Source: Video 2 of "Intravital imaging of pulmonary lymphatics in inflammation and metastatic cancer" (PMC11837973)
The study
The authors use a small suction-stabilised window to image the lung surface around a pulmonary vein in living, anaesthetised, mechanically ventilated mice. They film collecting lymphatics, which have two-leaflet valves, and study lymph flow and leukocyte traffic in inflammation and cancer.

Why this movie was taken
It compares ventilator settings in a lung inflamed with bacterial lipopolysaccharide (LPS), given into the airways, probably about 1 day earlier. Red shows cell membranes (probably the Rosa26 mTmG reporter; the genotype is not stated for this movie). Blue shows blood plasma (Evans blue, injected into a vein, labels plasma proteins). It is one panel, a single-plane 2D scan of the same field; an on-screen label changes from lower to higher tidal volume ventilation (volume per breath), with minute ventilation matched. Native leukocytes in the lymph serve as flow markers. The printed clock runs from 0:00:49 to 0:01:35 (h:min:s). Scale bar 50 µm.

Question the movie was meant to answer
Does changing tidal volume affect lymph flow in lymphatics of the inflamed lung, judged from the movement of leukocytes inside them?

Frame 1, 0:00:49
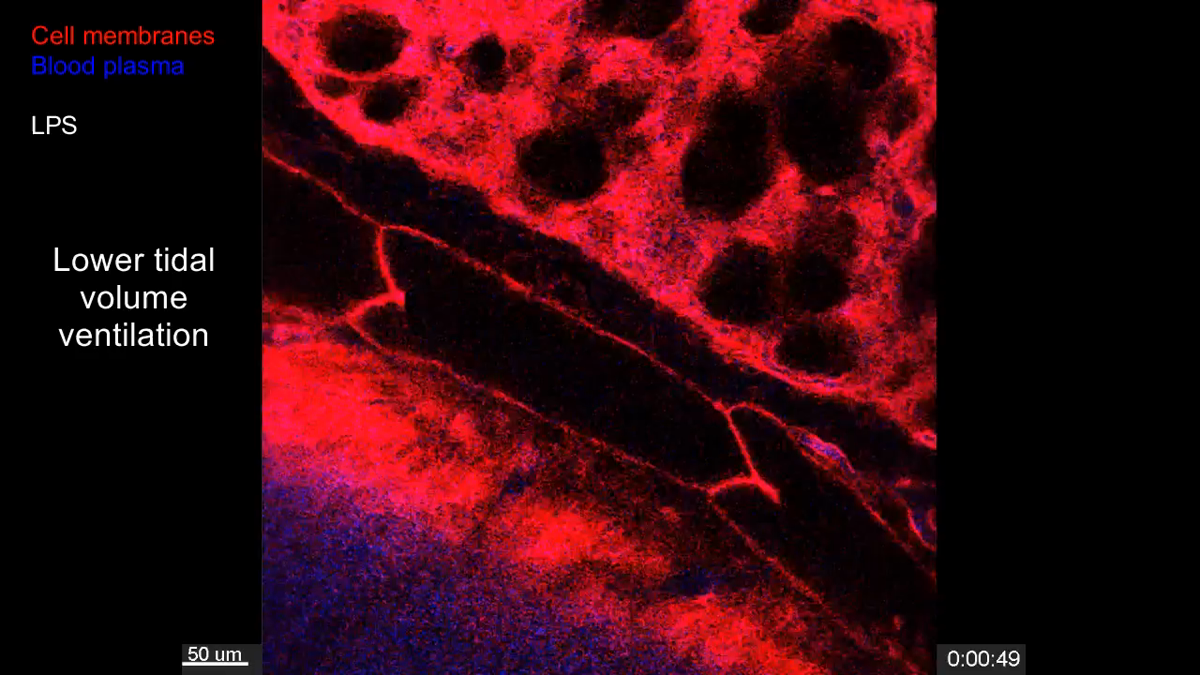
A collecting lymphatic runs between the air-filled alveoli and a pulmonary vein, in position to carry fluid, protein and leukocytes out of the inflamed lung. Its thin endothelial wall, outlined by the membrane label, encloses a segment about 300 µm long between two bileaflet valves. Both pairs of leaflets taper in the same direction, which sets the forward path for lymph: forward pressure parts them and backward pressure pushes them shut.

In other work, mouse lung collecting lymphatics lack smooth muscle cover, so breathing has been proposed as their pump (PMC7067749), with the valves rectifying it. Breathing need not be the only drive in an inflamed lung: the same paper's Video 1 labels flow in an LPS-treated lung as not dependent on ventilation. The experiment changes the volume of each breath while matching minute ventilation, so it asks whether breath size itself matters. LPS probably also raises lymph load by making blood vessels leaky and recruiting leukocytes.

At this moment, under lower tidal volume, the leaflet tips meet or nearly meet at both valves, consistent with closure or a very narrow opening, although one optical plane could miss a gap. Evans blue marks plasma in the vein, while the lymphatic lumen carries little of it. No leukocyte is clearly visible in the lumen, so there is no flow marker yet, and a single frame cannot show whether lymph is moving.

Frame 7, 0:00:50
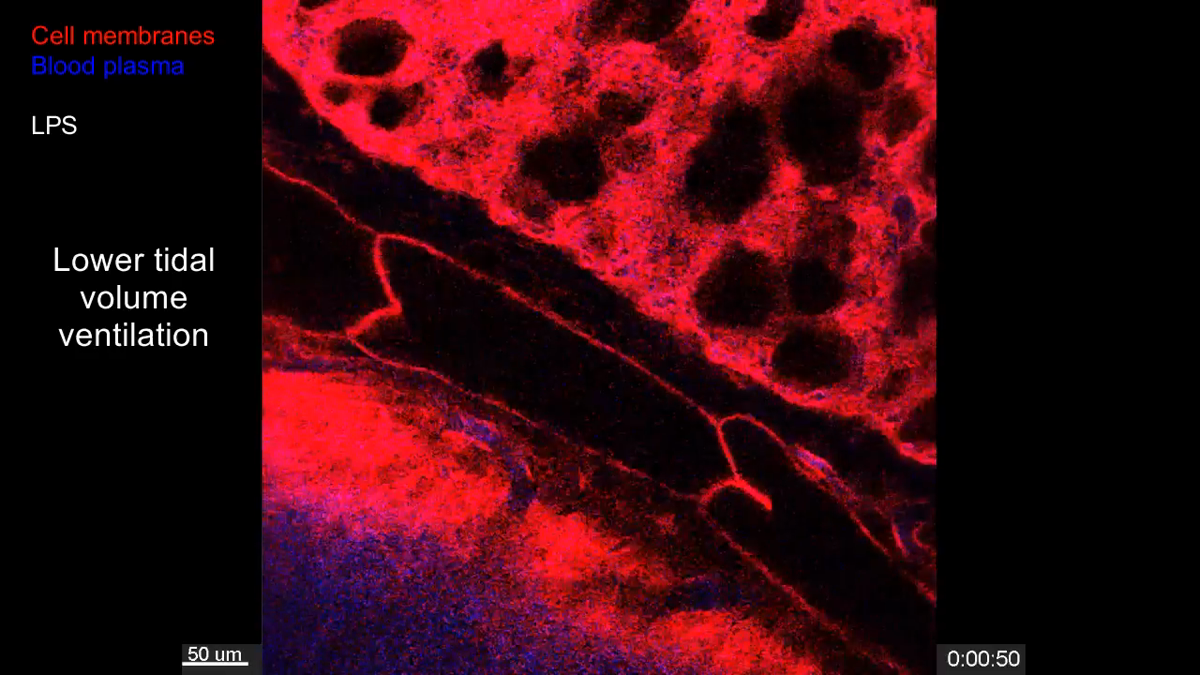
The inflamed lung goes through what is probably one small ventilator breath. In less than a second, the alveoli and the lymphatic together swing about 20–25 µm and return close to where they started. The lymphatic is therefore tethered to tissue that moves with each breath. Alveolar outlines differ slightly and a plasma-filled microvessel appears beside the vein wall, more likely because the optical plane has shifted than because plasma has leaked.

The downstream valve responds to this small breath. Partway through, its leaflets straighten until the tips barely touch or part by a few micrometres, while the upstream tips stay together, an arrangement that would let the segment empty. By the end the two downstream leaflets lie together along a longer stretch before their tip, as expected if pressure beyond the valve now equals or exceeds that within the segment, though a plane change could contribute. The segment keeps about the same calibre, so no squeezing of the lumen is evident.

No leukocyte can be followed through the segment, so tissue motion and leaflet motion are shown here but lymph flow is not.

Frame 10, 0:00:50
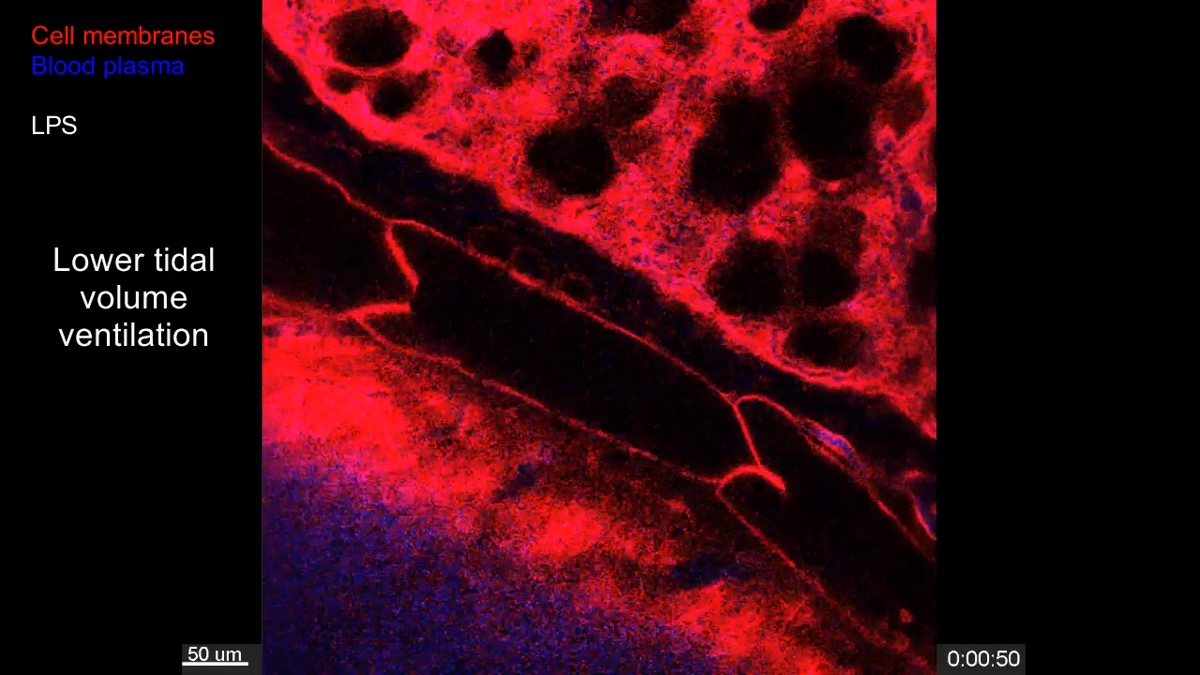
The upstream valve has probably opened while the downstream valve stays shut, the arrangement that would let the segment fill. The upstream leaflets, which met before, now end with a gap of roughly 15–20 µm between their tips, still pointing downstream. At the downstream valve the tips remain together, though they overlap over a shorter length. The opening need not take much forward pressure: in other work lymphatic valves are biased open at rest (PMC6650476), so the end of a back-pressure may be enough to part the tips.

The change comes as alveoli and lymphatic shift together by about 20 µm, so breathing probably supplies that pressure difference. The same shift moves the optical plane: the plasma-filled microvessel by the vein has dropped out of view, so part of the gap could be a different cut through the leaflets. The segment's calibre is unchanged, so filling is not shown.

Faint round cell outlines beside the wall lie outside the lumen. One small membrane-labelled body beyond the downstream valve may be a leukocyte, but a single sighting gives no flow direction.

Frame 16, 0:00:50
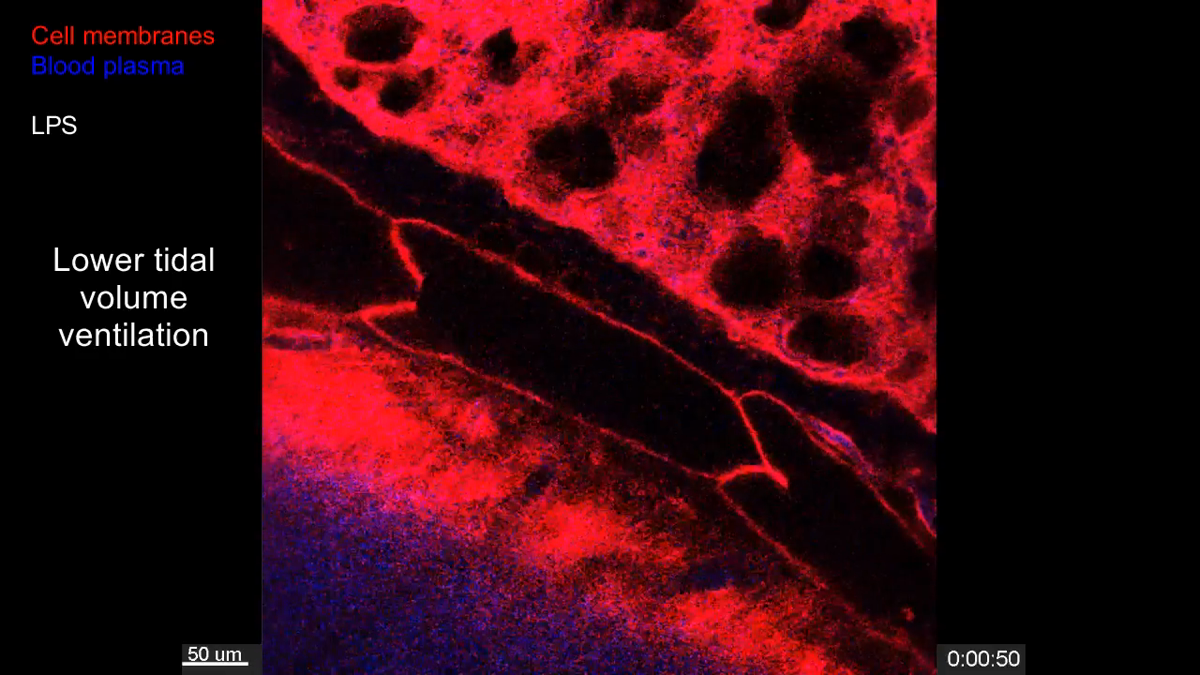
The upstream valve stays parted while the downstream valve stays shut, so the segment remains arranged to accept lymph from behind but not to pass it on. Alveoli and lymphatic swing together by roughly 10–15 µm and return most of the way, and the upstream tips show a gap of about 15–20 µm. The bright branch of the plasma-filled microvessel beside the vein, visible earlier when the tips met, is not clearly in view now. Parted tips and the missing microvessel therefore still go together, and a plane shift remains a possible contributor to the gap.

The downstream leaflets stay joined at their tips, and the lower leaflet looks flatter, perhaps from a small pressure change or a different cut. The segment does not widen, so an open inlet does not prove filling.

The small body beyond the downstream valve moves only with the tissue. It is probably attached to the wall or outside the stream, so it reports no lymph flow.

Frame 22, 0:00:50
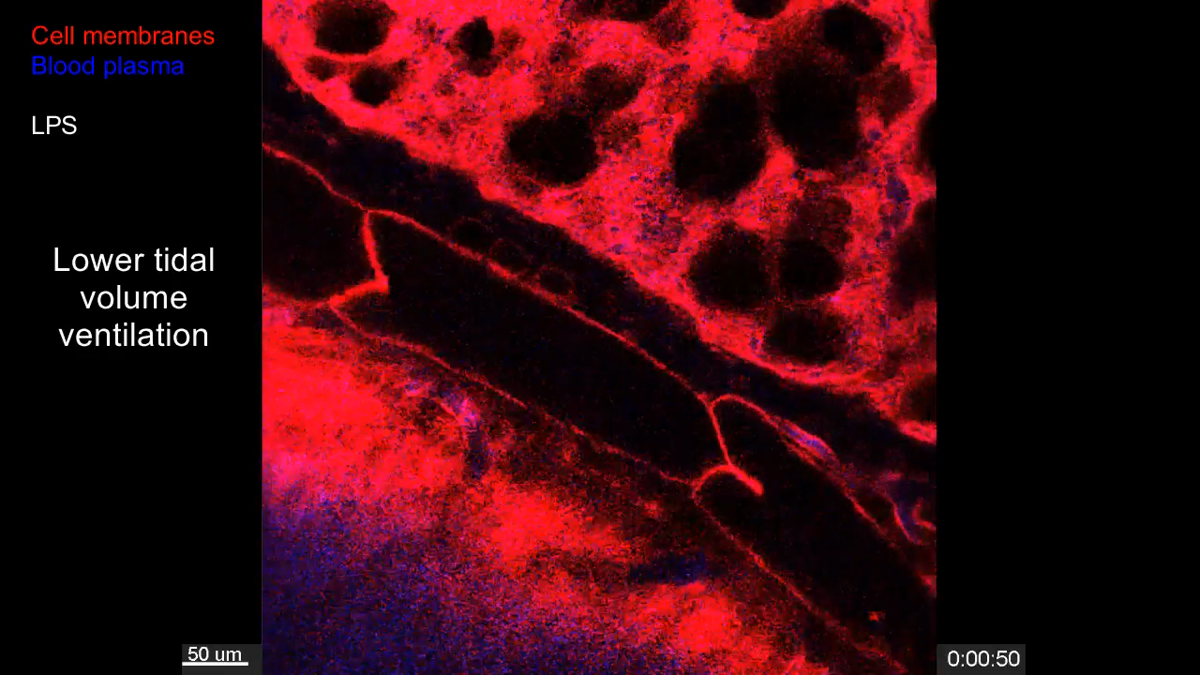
The upstream valve has probably shut again, sealing the segment at both ends. Its leaflet tips, about 20 µm apart at the start, come together in a fraction of a second, as the alveoli and lymphatic shift together by about 25 µm. Such closure needs pressure in the segment to exceed the pressure behind it, especially if these leaflets, like other lymphatic valves, rest slightly open. Back-pressure would then push passive leaflets together, with no muscle needed.

At the downstream valve the tips stay joined, and the lower leaflet arches more toward the segment and lies against its partner for longer, consistent with higher pressure beyond it. Both valves therefore look as if they are bearing back-pressure in this phase of the breath, probably lung inflation. However, the plasma-filled microvessel beside the vein reappears at the same moment, so a plane shift is a serious alternative.

The segment neither widens nor narrows clearly, and the small body beyond the downstream valve moves only with the tissue. The valve may cycle with breathing, but net lymph flow remains unshown.

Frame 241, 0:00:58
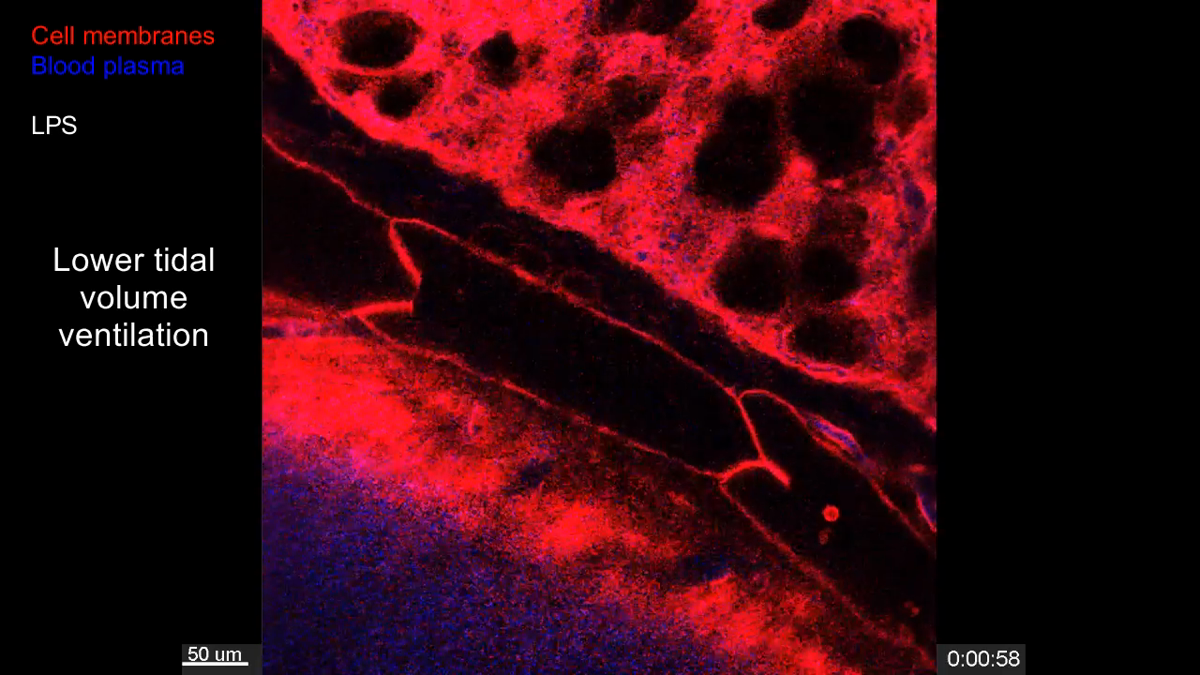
Lymph is moving slowly forward at lower tidal volume, and leukocytes pass both valves. At about 0:00:55 a round membrane-labelled cell, probably a leukocyte, comes up to the parted upstream leaflets and then a similar cell lies just inside the segment. It rocks there for over a second and fades, probably leaving the plane. At 0:00:56 another cell, about 10 µm across, lies between the downstream leaflet tips and is next seen just beyond them.

This second cell then swings with each small breath, but the swings add up. It drifts from about 10 to 40 µm past the tips by 0:00:58, so over any single breath it seems to go nowhere although it is gaining ground. The wall-side body further on has kept its place relative to the valve, which supports attachment.

The upstream leaflets alternate between meeting and parting by up to about 20 µm. The downstream leaflets stay joined for most of the interval but straighten repeatedly and sometimes part by roughly 10 µm, as at 0:00:57. The segment keeps its calibre. Small breaths therefore accompany slow, valve-gated transport, with few cells to mark it.

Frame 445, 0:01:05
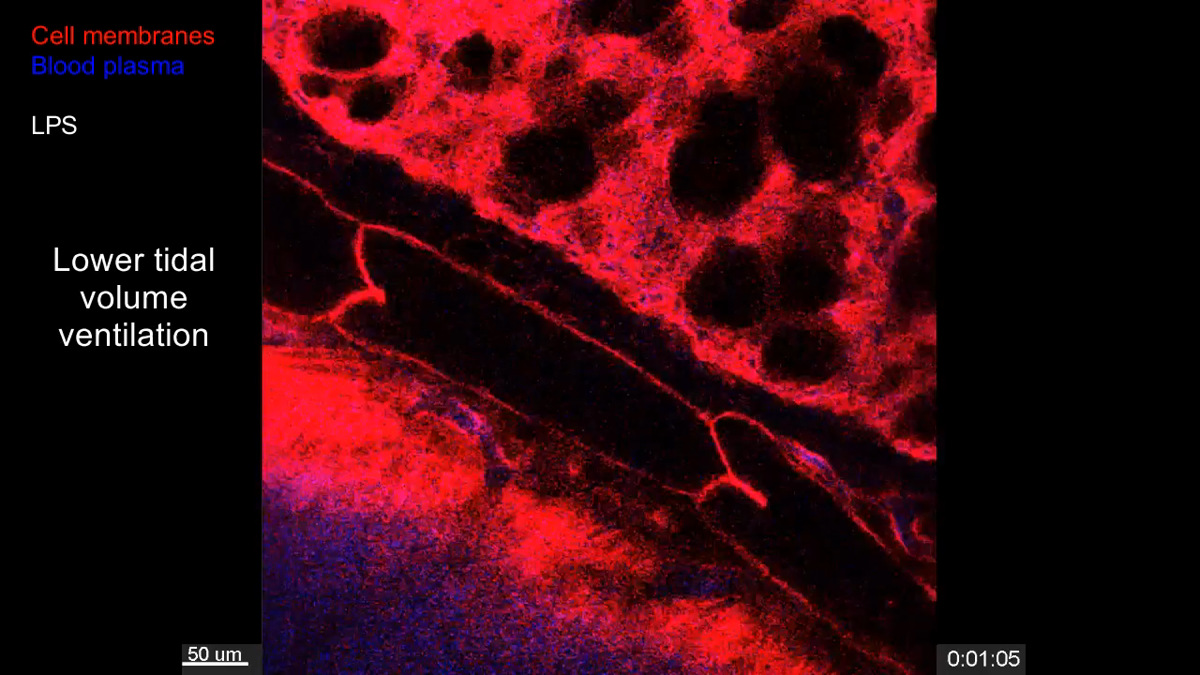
Lymph beyond the downstream valve keeps creeping forward at lower tidal volume. The round leukocyte advances from about 40 to 65 µm past the leaflet tips by 0:01:02, rocking by several micrometres with each breath, and then fades from the plane. Its drift is about 10 µm/s, or only a few micrometres per breath. A small group of round cells then appears about 95–140 µm beyond the valve and creeps on at a similar rate; one may be the same cell, but the link is not shown. In some phases of the breath these cells leave the plane, so a single breath can miss them.

No leukocyte is seen within the segment in this interval, so its own flow goes unmarked. Its calibre holds. The downstream leaflets are joined most of the time but briefly part by about 10–12 µm at 0:01:00, 0:01:03 and 0:01:04, so the outlet does open.

The upstream leaflets are parted for much of each breath and meet mainly when the plasma-filled microvessel beside the vein comes into view. That recurring pairing fits valve closure at one phase of breathing, probably inflation, or a shift in the plane, so it does not separate them.

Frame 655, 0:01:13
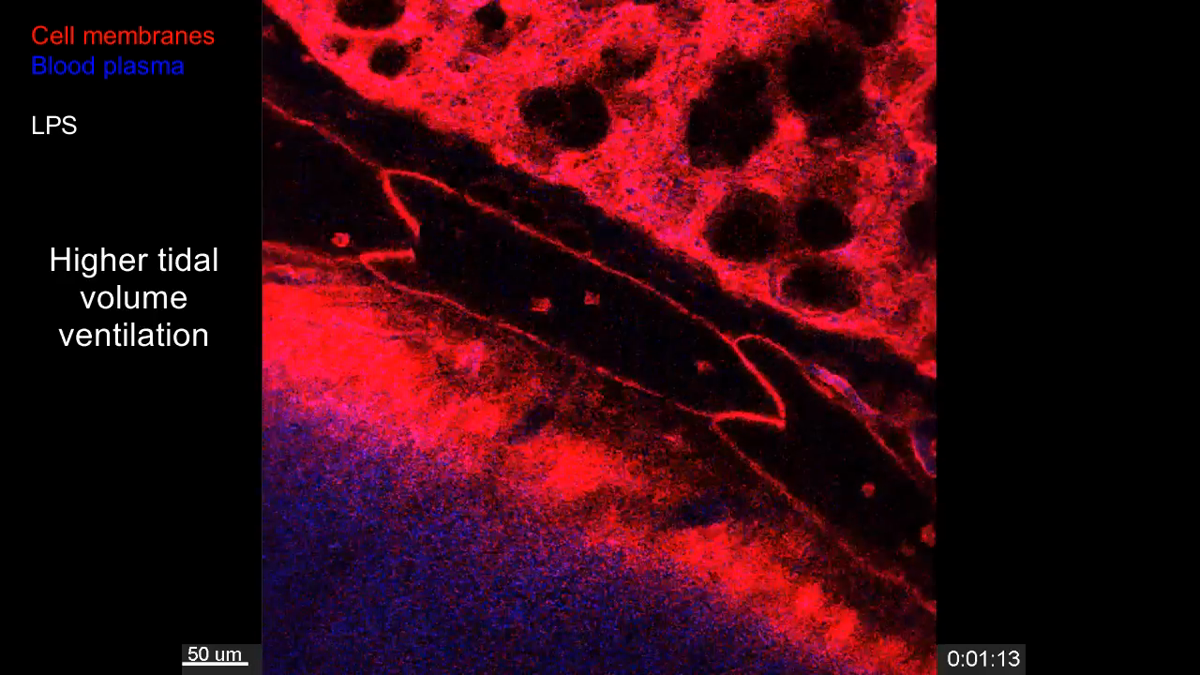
With larger breaths, the lymphatic moves lymph forward several times faster, in a to-and-fro rhythm. At about 0:01:08 the ventilation changes: tissue swings grow from about 30 to 90 µm and breathing slows to about 1.4 cycles per second. Leukocytes appear in the empty segment from one moment to the next, too abruptly for their entry to be traced, so a cut in the recording or an unseen change of plane is possible. After that, cells pass the parted upstream leaflets, and others leave through the downstream valve at about 0:01:09.

Over the latest breath, cells in the segment slip back roughly 10–20 µm relative to the valves, then surge about 55 µm. They end about 50 µm ahead of where they were at a similar phase of breathing. A cell beyond the downstream valve follows the same rhythm, so this is flow within the vessel and not just tissue motion.

The downstream leaflets overlap during the backward slip, when the alveoli are most inflated, and part by up to 15–20 µm during the surge that follows as the lung deflates. Valves limiting backflow would turn the swing into net transport. The segment's calibre stays near 80 µm, so the larger breaths probably create pressure differences along the lymphatic without strong local squeezing. A chance pulse of cells remains possible.

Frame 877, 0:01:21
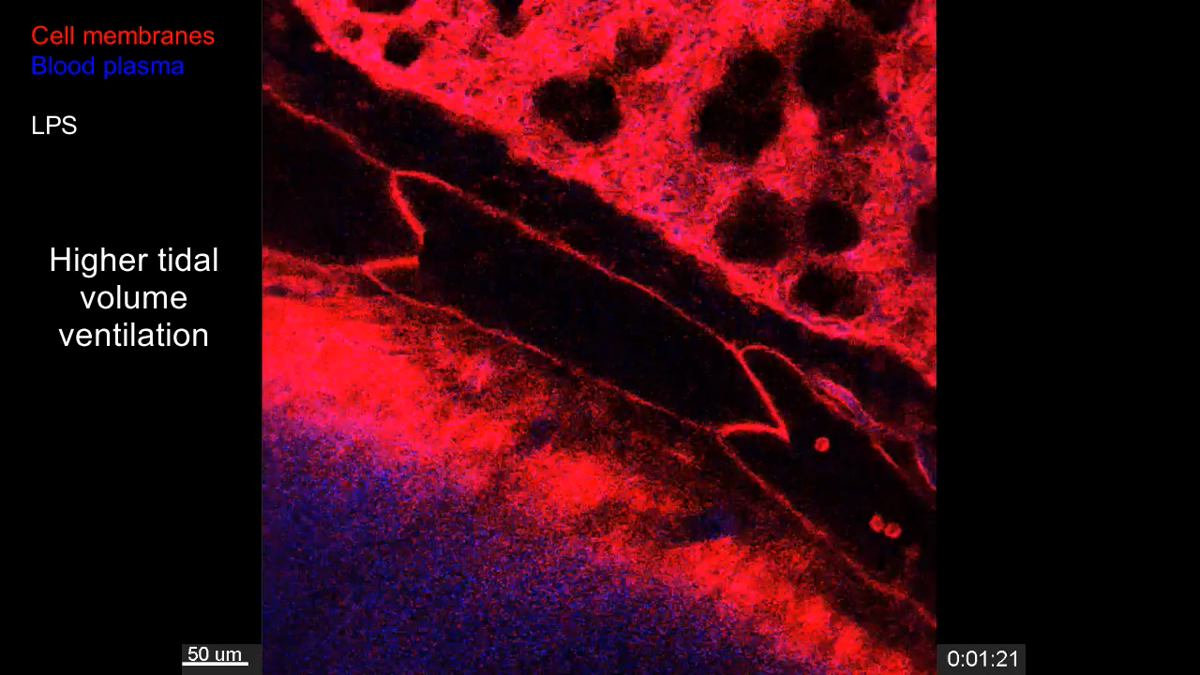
Larger breaths continue to carry leukocytes forward, and the valves are now seen to pass them. Since the last view, cells have entered through the upstream leaflets and successive groups have crossed the segment surge by surge at about 45 µm/s, taking around five seconds. At about 0:01:19 the downstream leaflets part, a leukocyte lies in the funnel between them, and a tenth of a second later three cells lie beyond the tips.

This small cluster then moves on from about 50 to 95 µm past the tips in roughly one breath. It does not advance smoothly: near peak inflation it slips back about 10–15 µm while the leaflets are overlapped, then surges as the lung deflates. Closure limits the return but does not abolish it, and some fluid may move back before the leaflets meet.

Late in the breath, another round leukocyte appears about 20 µm past the tips and moves to nearly 30 µm. It may have just come through the valve, but the leaflets look joined in this plane, so a gap above or below, or drift into the plane, remains possible. The segment keeps its calibre, so strong local squeezing again seems unlikely to drive the flow.

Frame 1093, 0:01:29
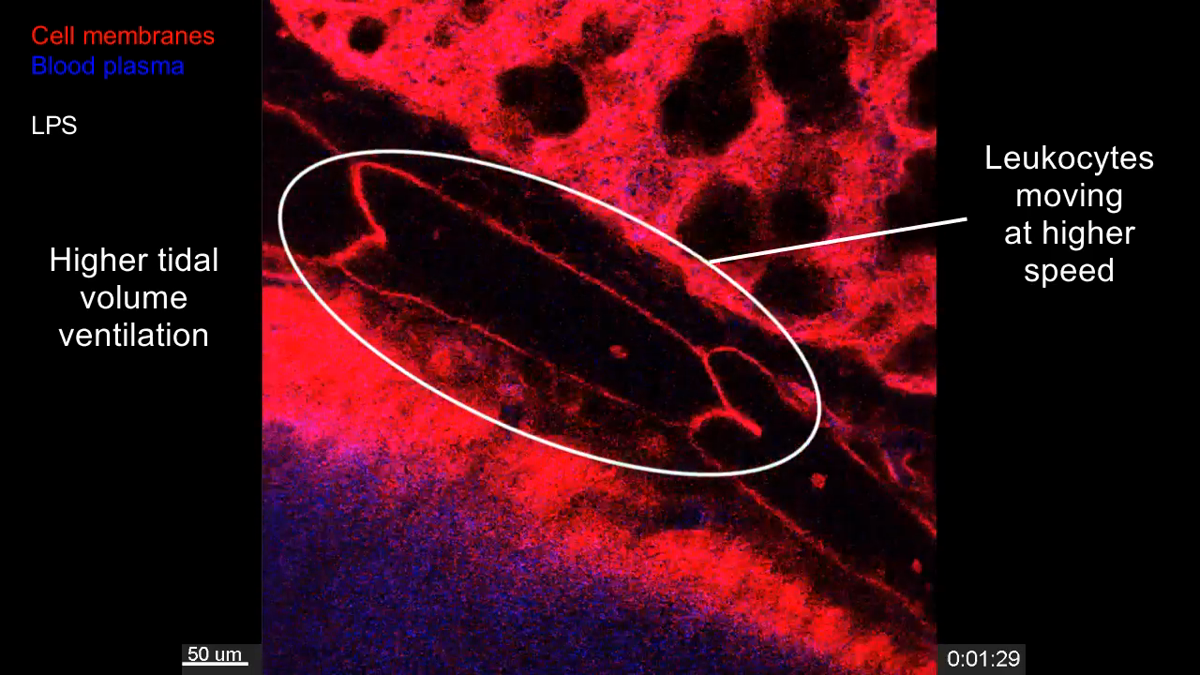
Larger breaths keep driving lymph forward, with the downstream valve again opening on each surge. New leukocytes occupy the segment, and over roughly one breath the brighter one surges about 40 µm relative to the valve, slips back about 15 µm, then surges about 40 µm again; its dimmer companion drops briefly from the plane. It ends about 25 µm ahead of where it was at a similar point in the previous surge. A cell beyond the valve follows the same rhythm, so lymph moves on both sides together.

During the first surge the downstream tips part by roughly 15 µm. They are joined again during the backslip, as expected of leaflets answering pressure reversals. Closure limits return without abolishing it. No cell crosses the valve within this breath, and the calibre holds.

Successive leukocyte groups make a single chance pulse less likely. Because minute ventilation is matched, breath size probably matters here, although scarce markers at lower tidal volume and the one-way order of settings limit the comparison.

